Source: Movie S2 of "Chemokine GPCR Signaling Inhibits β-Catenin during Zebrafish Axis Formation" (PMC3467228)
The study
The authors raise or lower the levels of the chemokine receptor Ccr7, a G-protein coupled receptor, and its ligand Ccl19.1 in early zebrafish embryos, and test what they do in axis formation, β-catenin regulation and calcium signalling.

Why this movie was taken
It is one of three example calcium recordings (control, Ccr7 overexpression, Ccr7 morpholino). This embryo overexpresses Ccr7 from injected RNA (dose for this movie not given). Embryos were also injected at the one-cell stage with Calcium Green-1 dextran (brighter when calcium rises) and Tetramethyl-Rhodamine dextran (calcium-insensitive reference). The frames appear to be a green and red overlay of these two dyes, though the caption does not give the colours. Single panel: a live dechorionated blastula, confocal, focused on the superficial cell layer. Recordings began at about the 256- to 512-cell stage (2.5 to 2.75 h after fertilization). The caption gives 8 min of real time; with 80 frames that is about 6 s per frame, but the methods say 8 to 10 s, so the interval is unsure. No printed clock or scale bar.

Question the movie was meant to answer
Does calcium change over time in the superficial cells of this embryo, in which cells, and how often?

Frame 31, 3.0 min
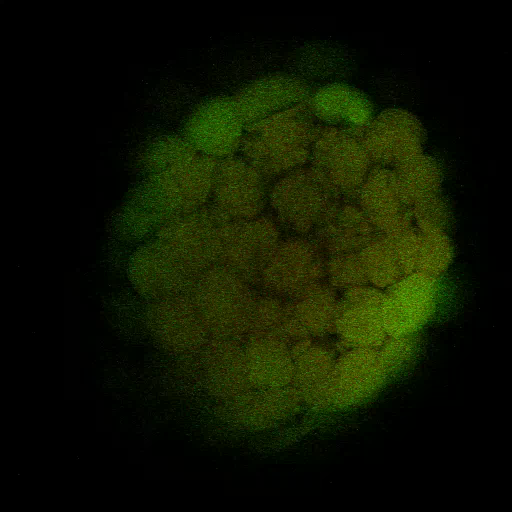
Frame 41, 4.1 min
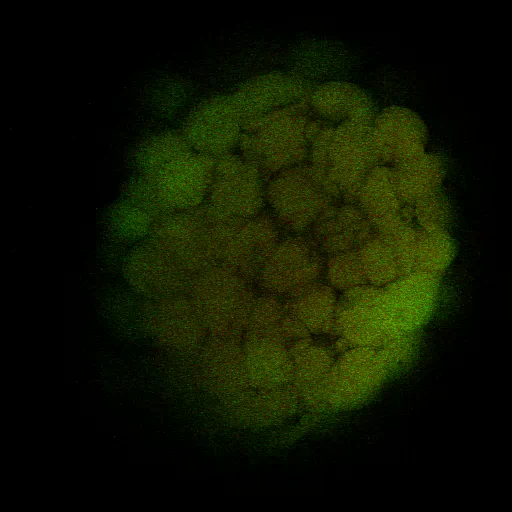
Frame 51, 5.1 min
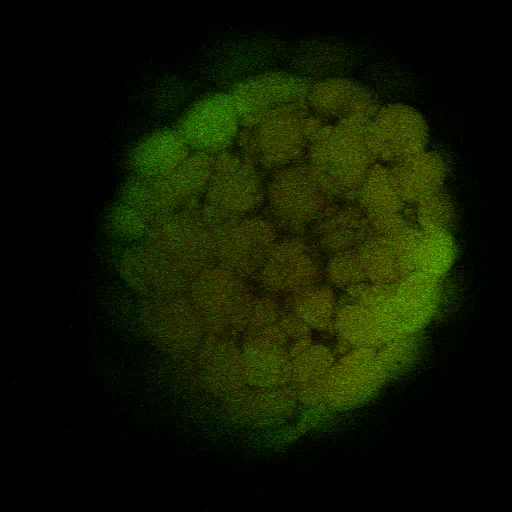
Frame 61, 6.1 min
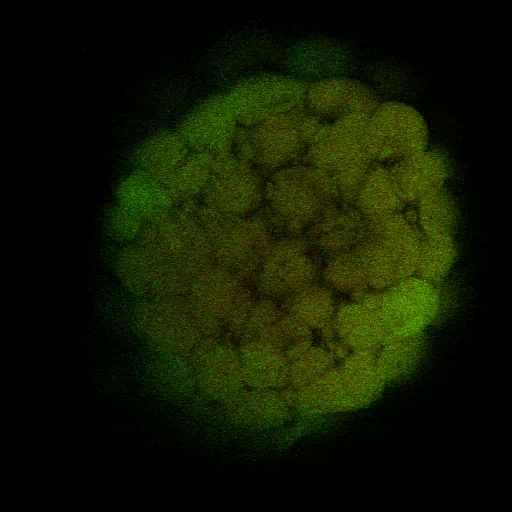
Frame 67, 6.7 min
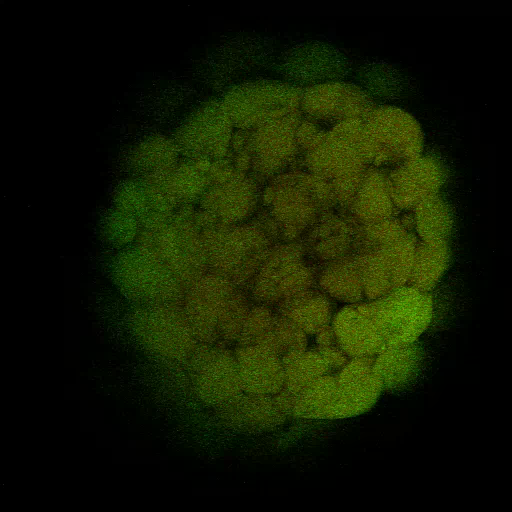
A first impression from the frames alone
A calcium rise passes along a file of neighbouring rim cells at a nearly constant delay and does not enter the sheet. The frames show the four cells gaining Calcium Green in order of contact. My notes put the half-rises at about 3.9, 4.3, 4.7 and 5.0 min, or 20 to 25 s per cell at 6 s per frame. Inner neighbours stay near rest and the next cell beyond does not follow. In established work, early zebrafish superficial-cell transients are usually described as sporadic and cell-autonomous, although coordinated activity among neighbours is also reported. A slow, selective relay is my inference: a pause in each cell followed by regenerative release would fit better than free diffusion through an evenly coupled sheet. Extra Ccr7 could raise excitability enough for handover, but this movie cannot show that.

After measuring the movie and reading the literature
Calcium rises step along four neighbouring fish cells
In one zebrafish embryo carrying extra Ccr7, four touching cells at the edge of the image raised their calcium one after another about 20 seconds apart, but the order did not repeat and a slow rise shared by that part of the embryo could explain it as well as a signal passed from cell to cell.

The tests that would prove a relay could not be run: no coupling block, no second Ccr7 embryo, and no tracked cells in the control. Two tests that could be run came out weak or against it.

The early zebrafish blastula shows calcium rises in its superficial cells, which the source paper counts one by one. The first reader saw four touching rim cells fire in order of contact in an embryo given extra Ccr7. That is correct, once, in 4 of 4 cells. Half-rises fall at frames 39.7, 43.6, 46.7 and 50.4, so each cell follows by about 20 s at 6 s per frame, or up to 39 s if the Methods interval applies. The Calcium Green rise exceeds the rhodamine change and follows cell outlines. Inner neighbours stay flat and the cell beyond the last one does not follow.

The order does not hold up as a path. About 30 frames earlier the last two cells fired the other way round. At the end the first two fired together and the third stayed silent. Calcium does not clearly enter each cell from the side of its earlier neighbour.

Across the movie, touching cells fired within six frames of each other 25 times against 13 expected when event trains were permuted among cells. With possible duplicate regions removed this is 16 against 9, and without the reported file 13 against 8 (p 0.02). But counting only strong rises leaves 9 against 6 (p 0.13), and shuffling each rise by up to six frames gives nearly the same number (p 0.07, or 0.27 without duplicates). So neighbours are active together, yet a slow rise of activity in a region would do this without handover.

The apparent sparing of the sheet may be partly optical, since cells in the middle of the section may be deep and less active; this is inferred from voltage imaging at the same stage.

The control and morphant movies show no ordered file by eye, but have too few clear rises to count as true absence. Nothing here links the sequence to Ccr7.

The source paper reports frequency only. The nearest published result is sequential voltage signalling between adjacent superficial blastomeres at the same stage (PMC9688842). What remains new is one measured calcium example. It deserves tracked cells in many embryos before any mechanism is proposed.

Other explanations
1) Slow regional drive or phase-offset oscillators. For: survives the ±6-frame jitter test; repeat intervals of about 23 to 33 frames in A to D with changing phase; some cells at lower right look notched as in division. Against: very even lags in this file. About 35%.
2) Chance order plus selection by eye. For: a 4-cell chain is common in shuffles (p 0.16 to 0.32). Against: regular lags are rare in shuffles, though post hoc. About 25%.
3) Focus, tilt or glow. For: red rises 24% in C, an out-of-focus cell above B and C rises at 38.9 and could be an unseen source. Against: ratio steps follow cell outlines and red is minor in 31 of 33 rises. About 5%.
Non-entry into the sheet may be optical: central cells in this section may be deep and less active; PMC9688842 saw single-plane signals only at the outer edge. About 65% likely, so path choice is weak evidence.

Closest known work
PMC9688842 (opened), nearest: whole-cell voltage transients limited to superficial blastomeres at 2.5 to 4.5 h, with sequential signals between adjacent cells (Figure 3R-AA). Same stage, layer, rim location and neighbour sequence. Differs: voltage, about 10 s long, no Ccr7. Left as new: a calcium example with measured lags of about 20 s, in one Ccr7 embryo.
PMC2900303 (opened at passages): in Rgs3 morphants at somite stage, calcium transients lead to responses in neighbours, not in wild type. Differs in stage and tissue; it also cites aperiodic early enveloping-layer fluxes.
PMC12173237 (opened at passages): calcium waves at egg activation and furrows, not between whole blastula cells in the parts read.
PMC3102083, PMC7170879, PMC6312409 (abstracts only): bridges between gastrula cells; intercellular waves in other tissues.
Older zebrafish calcium papers cited by the source were not read.

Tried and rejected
Could not be run: coupling block, ligand removal, uncaging, more Ccr7 embryos, tracked control cells. Came out against the relay: ±6-frame jitter, the 0.2 amplitude cut, order reversal, within-cell gradients. Raw rise-map peaks (60 here, 7 in S1, 23 in S3) include edge and noise peaks and are not used as rates. Late S1 rim rises were not counted because the ratio climbs as the embryo shrinks from focus. Refractoriness does not clearly explain the stop beyond D, since C refires after 23 frames. The left-rim and lower-right sequences in my first report were picked by eye from the onset list and are withdrawn as evidence. Regions were placed by hand; some may mix cells.

